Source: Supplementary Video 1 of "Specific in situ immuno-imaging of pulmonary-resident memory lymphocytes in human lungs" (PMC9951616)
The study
The authors develop antibody labelling combined with fibre-based optical endomicroscopy (KronoScan imaging system, Panoptes fibre), aimed at resident memory T and B cells in donated human lungs ventilated ex vivo.

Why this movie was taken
It is an in vitro test before work in whole lungs. Cells from a human lung tissue digest were stained with FITC anti-CD69 (green, 498-565 nm) and PE-Dazzle anti-CD103 (red, 620-764 nm), markers used for resident memory T cells, then imaged in suspension in a black 96-well plate. Four panels, left to right: green intensity, green lifetime, red intensity, red lifetime. Intensity colour bars run from 30 to 80; lifetime bars from 0 (violet/blue) to 5 (red), probably ns, unit not printed. Scale bar 100 µm. The frame counter starts at 0 and reaches 14; the system is stated to image at 3 frames per second, but no running clock is printed.

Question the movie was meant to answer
Can the fibre system detect CD69 and CD103 labelling on lung cells, by intensity and by lifetime, and how do the two channels compare?

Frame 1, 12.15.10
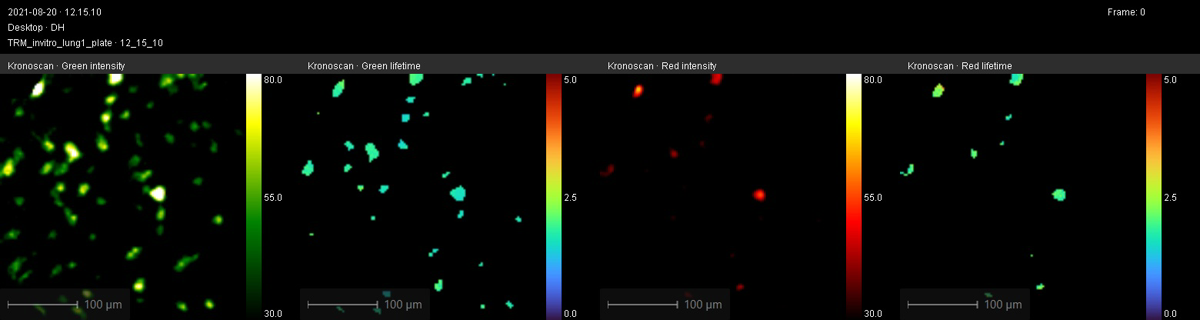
Lung-resident memory T cells stay in tissue partly because CD69 antagonises S1PR1, the receptor that guides lymphocytes out, while CD103 (integrin αE, paired with β7) binds E-cadherin on epithelium [PMC6250821]. Digestion has removed most of those attachments, so this suspension tests whether the surface markers can be detected, not residency itself. CD69 also appears on recently activated cells, and a lung digest includes macrophages and epithelial cells, so co-labelling suggests a resident T cell without proving it.

At the start, about 40 separate or touching cells and clumps give signal in the FITC anti-CD69 channel, over a wide brightness range. Many are roughly 10 µm across, plausible for lymphocytes blurred by the fibre; the larger, saturated bodies, about 20 µm or more, are probably clumps or macrophages. Only about seven show PE-Dazzle anti-CD103 signal, all on CD69-channel bodies, consistent with a double-positive subset. Spillover could also produce this overlap, since the brighter CD69-channel bodies are mostly the CD103-positive ones and the saturated display hides their true ratio. In the study's blood mononuclear cells, stained alike and shown on the same scale, the CD103 channel stays empty and the CD69 channel nearly so apart from stray light, so the abundance here probably reflects the lung digest. Lifetimes sit near 1.8 in the CD69 channel and 1.9–2.3 in the CD103 channel. Unlabelled lung matrix in the study's baseline recordings reads mostly 2.5–2.9 in the CD69 channel, which favours antibody over matrix autofluorescence, though macrophages lack such a control.

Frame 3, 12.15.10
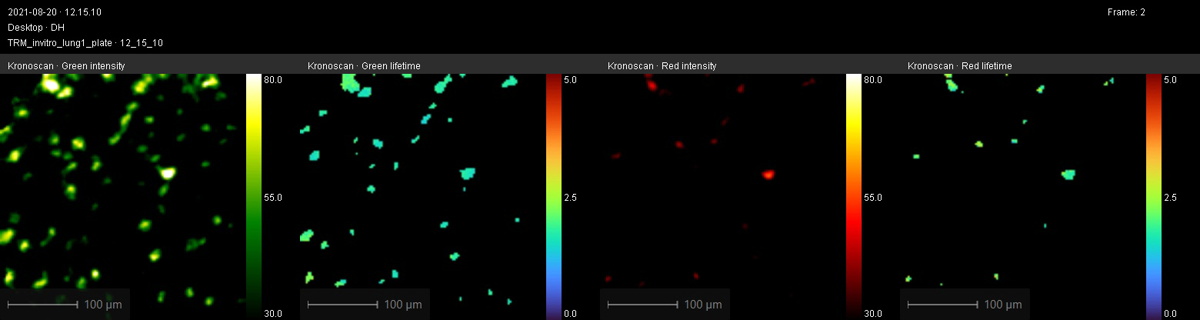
The suspended cells are moving passively relative to the fibre tip. In about 0.7 s many shift by tens of micrometres, hundreds of times faster than the roughly 10 µm per minute of T cells crawling in tissue. The direction changes between upper, middle and lower parts of the field, but cells side by side at the same level mostly move together. That fits the fibre or the whole fluid shifting while each scan is drawn row by row, better than local swirls or independent cells. A string of three or four CD69-channel cells keeps its order as it travels, so these cells are probably stuck together, perhaps by DNA released during digestion.

The bright CD69/CD103 cell near mid-field first moves sideways, then ends about 30 µm from its start and keeps both signals, so its overlap belongs to one moving cell or clump, though spillover or autofluorescence would travel with it too. The cell heading the string dims in both channels, more plausibly by leaving focus than by losing surface markers in under a second. The mid-field cell's lifetimes stay near 1.6 for CD69 and 1.9 for CD103, so they depend less on movement and focus than intensity does.

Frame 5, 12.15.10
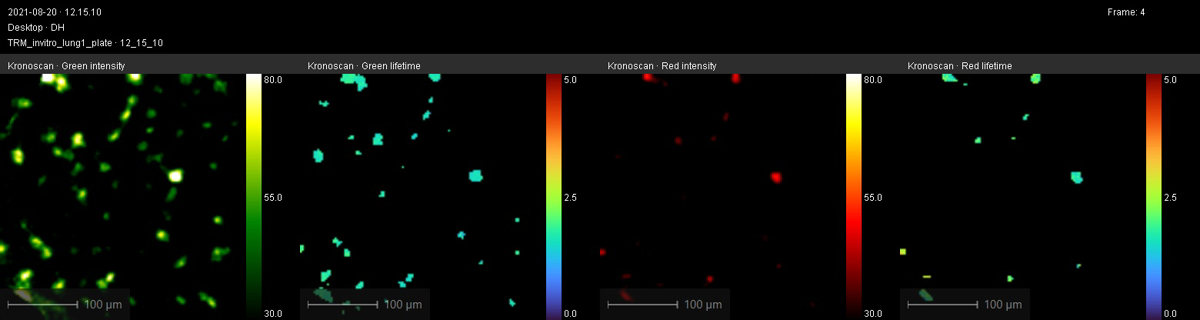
The suspended cells are rocking back and forth relative to the fibre tip rather than streaming past it. The string of CD69-channel cells shifts about 10–15 µm and then largely returns, keeping its order. Cells side by side again move together, and shifts vary mainly between levels of the scan, which supports movement of the fibre or of the whole fluid during each scan. The string bends as it moves, and faint strands join some other cells, consistent with flexible, sticky material such as released DNA.

The bright double-signal cell persists, shifting about 10 µm, while another cell or clump at the field edge probably returns brighter in both channels. That is too fast for new CD103 display and fits refocusing, so counting positives in one frame would miss cells. CD69-channel lifetimes stay near 1.7–1.8, but one small object entering at the side reads about 2.7 in the CD103 channel, possibly from autofluorescence or too few photons.

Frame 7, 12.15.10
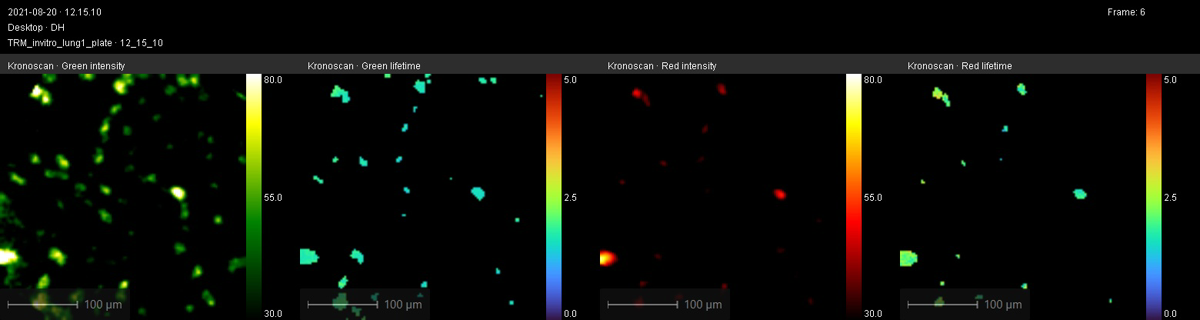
The digest has brought its strongest CD103-channel object yet to the fibre, a body at the field edge that also saturates in CD69. It is about 25 µm across even though the edge cuts it off, so it is more likely a lymphocyte clump or an autofluorescent macrophage than a single resident T cell. If it is the edge object that read about 2.7 earlier, its present 2.2 suggests that value came from too few photons.

CD103-channel lifetimes now differ between bodies. The mid-field cell reads about 1.8, against 1.6 in its CD69 channel, while one of a bright pair reads about 2.3–2.5 and its partner about 1.9. Most labelled cells so far read 0.2–0.4 longer in the CD103 channel, so a small gap alone cannot separate PE-Dazzle from FITC spillover. Different mixtures of antibody, spillover and autofluorescence could explain the longer value, but only controls would tell.

The mid-field cell briefly appeared stretched to about 38 µm, then compact again. Neighbours slanted the same way, so this was motion during the scan, not cells changing shape. The string of cells still keeps its order while drifting roughly 30–40 µm, supporting adhesion.

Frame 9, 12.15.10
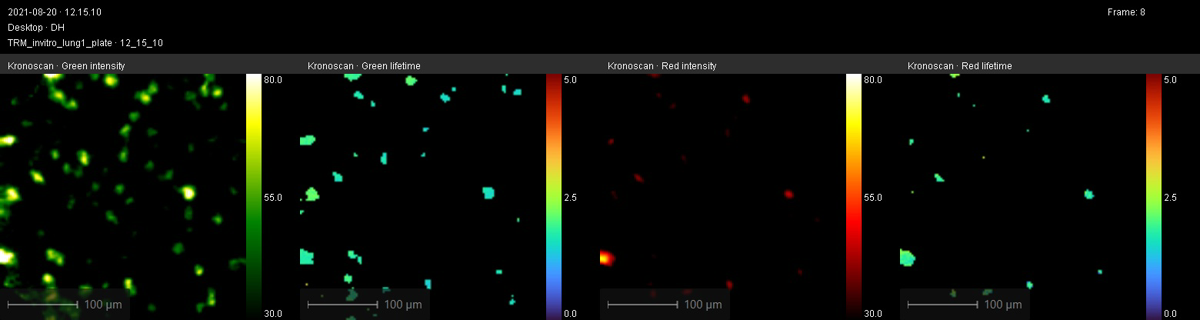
The digest now shows that strong CD69-channel signal need not bring CD103 signal. Two bright bodies, one at the side of the field and one near its top, have CD69-channel lifetimes near 2.1, slightly longer than the 1.6–1.8 of most neighbours, yet almost no CD103 signal. The side body is at least as bright in CD69 as the mid-field double-signal cell, so FITC spillover alone would have made it visible in both channels, and differences in CD103 labelling probably contribute. They could be CD69⁺CD103⁻ cells, a phenotype known among lung-resident CD4 T cells, or autofluorescent macrophages. Lifetimes tend to be longer on this side of the field, so the small difference is weak evidence for either.

The mid-field double-signal cell moves about 11 µm and weakens in CD103 while remaining bright in CD69; its lifetimes stay near 1.55 and 1.8. Refocusing or noise close to the display threshold is likelier than loss of the integrin within a second.

Cells in the upper field shift about 35 µm, most of it in the first step, while the lower ones jerk about 10 µm and return. The string still keeps its order, so the motion remains passive, with cells carried along rather than crawling.

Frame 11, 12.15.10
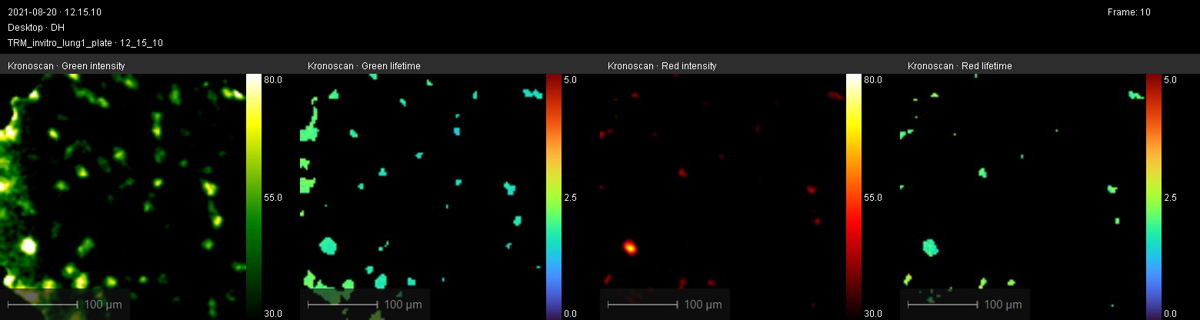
A shred of undigested tissue, or a mat of debris and released DNA, is probably being carried under the fibre. Its lattice-like texture, first faint at the field edge, becomes a broad CD69-channel sheet in the second step, when the nearby cells also jump roughly 25–35 µm inward. The texture moves with those cells, so it is material in the fluid rather than a pattern fixed to the fibre. The diffuse sheet shows almost no CD103 signal, though two or three bodies along it do faintly. Where measurable its CD69-channel lifetime is near 2.0–2.2, longer than the 1.6–1.8 of most free cells but shorter than the 2.5–2.9 of unlabelled lung matrix in the study's baseline recordings. Elastin or collagen alone therefore fits poorly; trapped antibody, or a mixture, fits better. One CD103-poor body noted earlier now reads about 1.9 as it moves inward, so its longer value owed something to position.

The strongest double-signal object is now fully in view: one rounded body, about 24 µm across, with CD103-channel signal peaking at its centre. That favours a macrophage or tight clump over a lone lymphocyte. Lifetimes near 1.8 in both channels leave FITC spillover possible.

Nearby, a stuck pair of cells looks compact, then tilts the opposite way, probably tumbling passively.

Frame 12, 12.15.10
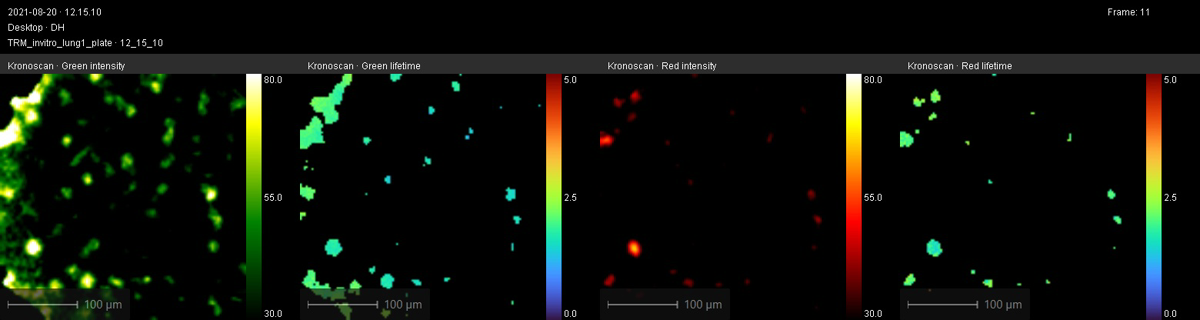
The tissue shred is bringing several attached or embedded bodies under the fibre. As the uppermost material moves about 40 µm inward, rounded, CD69-saturated bodies crowd into a bright band along the edge of the field. The band's outer curve is the limit of the fibre's view, not the margin of the tissue, so these bodies have probably slid in from beyond it. The lower part of the sheet keeps about the same brightness. Four of the bodies now also show CD103-channel signal. They could be resident T cells still held in epithelium by CD103 and E-cadherin, but that is a guess. Because CD103 signal coincides with the brightest CD69-channel spots, spillover or macrophage autofluorescence fits as well. Lifetimes near 1.9–2.1 in the CD69 channel and 2.0–2.2 in the CD103 channel do not decide between them.

Free cells nearest the top shift about 40 µm, those in the upper third 14–20 µm and those at mid-field only 8–11 µm. The large double-signal body moves about 6 µm and keeps both signals, with lifetimes near 1.7–1.8. This graded displacement is again passive, combining flow or fibre motion with the scan.

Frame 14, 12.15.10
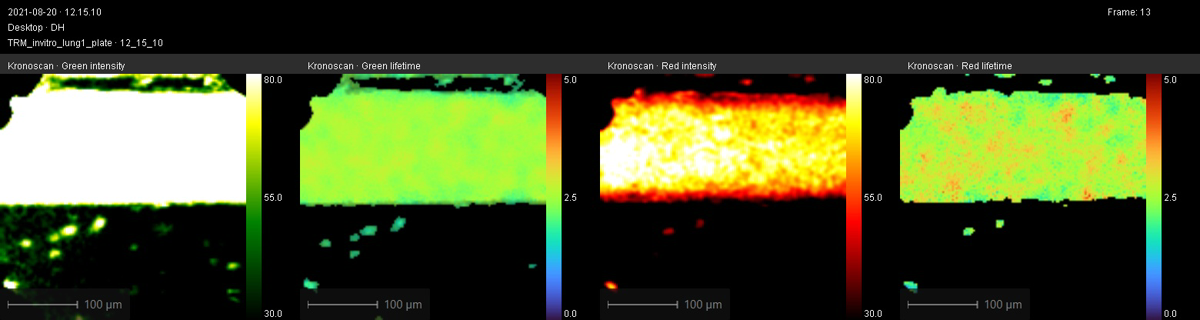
A burst of stray light, not cells or tissue, has probably flooded the recording. It first fills the last rows of the field, then, after a short gap, a band about 160 µm deep, saturating the CD69 channel and strongly lighting the CD103 channel. Each edge of the band crosses the whole field within a few scan rows, milliseconds at this frame rate, too fast for a fragment drifting past. The study's blood-cell movie has a matching band with no lung digest in the well, so no bright lung fragment is needed. Lifetimes are nearly uniform, about 2.5 in the CD69 channel and noisier around 2.7 in the CD103 channel, with no cell outlines.

Just before the light saturates, many unrelated free cells in the upper and middle field jump from about 1.7 to 2.2–2.4 in the CD69 channel, while lower ones stay at 1.8–1.9; cells beyond the band read 1.8–1.9 too. Background light or a timing shift is likelier than a cellular change, and it is larger than the small differences between bodies used earlier to suggest cell or tissue types.

Below this, the large double-signal body and its neighbours are jerked along and smeared on a slant, then it reappears compact near the lower edge, shifted about 25–40 µm at each step. It keeps both signals, with lifetimes near 1.9, so it survived as one body or tight clump.

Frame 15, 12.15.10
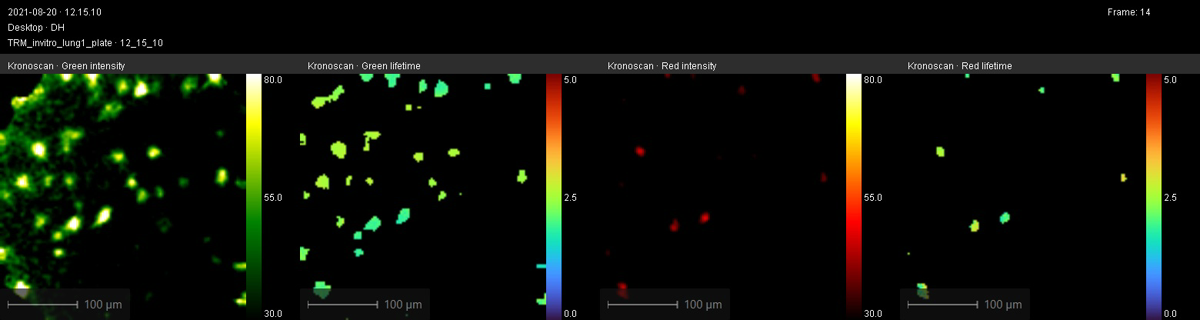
The digest's cells come back into view almost undisturbed. The overwhelming signal is gone within one frame, about 0.3 s, yet a neighbouring CD69/CD103 pair keeps its spacing and shifts only about 10 µm. A large solid fragment sweeping past should have dragged such loose cells with it, which further supports stray light. The textured sheet now reaches much further across the field, and rounded CD69-channel bodies lie within it.

Many cells carry CD69-channel signal, but only about half a dozen show CD103-channel signal, all faint and mostly on CD69-bright bodies. This fits a minority double-positive population, though spillover remains possible.

CD69-channel lifetimes are near 2.5 in many cells in the upper and middle field, including some outside the sheet, but 1.9 or less in most cells lower down. A shift that follows the scan level rather than the kind of cell is more likely instrumental than biological. In the study's companion digest stained for CD69 and CD20, whole fields also step up by about 0.5 between frames. The pair's CD103 lifetimes, previously similar, now read about 2.7 and 2.0, a split more likely from scarce photons than from biology.

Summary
CD69 helps hold memory lymphocytes in lung by blocking S1PR1-guided exit, and CD103 with β7 binds epithelial E-cadherin [PMC6250821]. Digestion breaks most of those contacts, so the movie tests marker display, not residency. At 3 frames per second it spans about 4.7 s.

At 0 s (frame 0) about 40 cells and clumps gave CD69-channel signal and about seven gave CD103-channel signal, all on CD69-channel bodies. Through frames 4 and 8 (1.3 and 2.7 s) cells shifted by up to tens of micrometres. They moved passively; cells at the same scan level mostly moved together, and one string kept its order. A strong double-signal body reached the field edge at frame 6 (2 s) and was fully visible from frame 10 (3.3 s), beside a sheet of probable tissue or debris that travelled with the cells. A brief saturating burst at frames 12–13 was probably stray light, since the study's blood-cell movie shows a matching band. By frame 14 (4.7 s) cells were visible again, little moved. Signal changes within a second fit focus, not marker turnover.

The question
Partly. The fibre system resolves signal on cell-sized objects in both channels (frames 0, 4, 8). The CD69 channel shows many objects over a wide brightness range; the CD103 channel shows a sparse, overlapping subset. Frame 8 best shows that the two are not proportional: bright CD69-channel bodies at the same edge range from almost no CD103 signal to near saturation. Blood mononuclear cells stained alike and shown on the same scale give, apart from the burst, no CD103 signal and only faint CD69-channel patches, though how many cells were in view is unknown.

Before the burst, lifetimes are mostly 1.6–2.1 in the CD69 channel and 1.8–2.35 in the CD103 channel, and do not separate cell classes. They are shorter than the 2.5–2.9 of lung matrix in the study's other movies, and close to pre-labelled cells imaged in lung (about 2.0 and 2.1–2.5), which favours antibody over matrix autofluorescence. Around the burst, CD69-channel values in the upper and middle field rose to about 2.2–2.5, too broadly to be cell-specific. Without unstained digest, isotype and single-stain controls, the movie cannot prove specific labelling or identify resident T cells.

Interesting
First, the CD103-to-CD69 signal ratio varies widely between bodies (frame 8). This could reflect CD69⁺CD103⁻ and CD69⁺CD103⁺ resident T cells, or macrophage autofluorescence. I am confident of the variation but not of its cause. Flow cytometry of the same digest with CD3, CD4, CD8 and macrophage markers, plus unstained cells, would test it.

Second, the large double-signal body (frames 10 and 11) is about 24 µm across in both channels and stays together when jerked 25–40 µm (frames 12 and 13). It may be an autofluorescent macrophage, or a tight clump including a T cell. Size leans me weakly toward the macrophage, but its labelled-cell-like lifetimes do not decide. Confocal imaging with CD3, CD68 and a nuclear dye would tell.

Third, some cells travel as a string, and others seem embedded in the sheet (frame 11). Released DNA or surviving matrix could retain cells, biasing which ones a digest yields. Adhesion is likely, its material a guess; the sheet's lifetime near 2.0–2.2 fits trapped antibody or a mixture better than elastin alone. DNase treatment, DNA and E-cadherin staining, and second-harmonic imaging of collagen would test it.

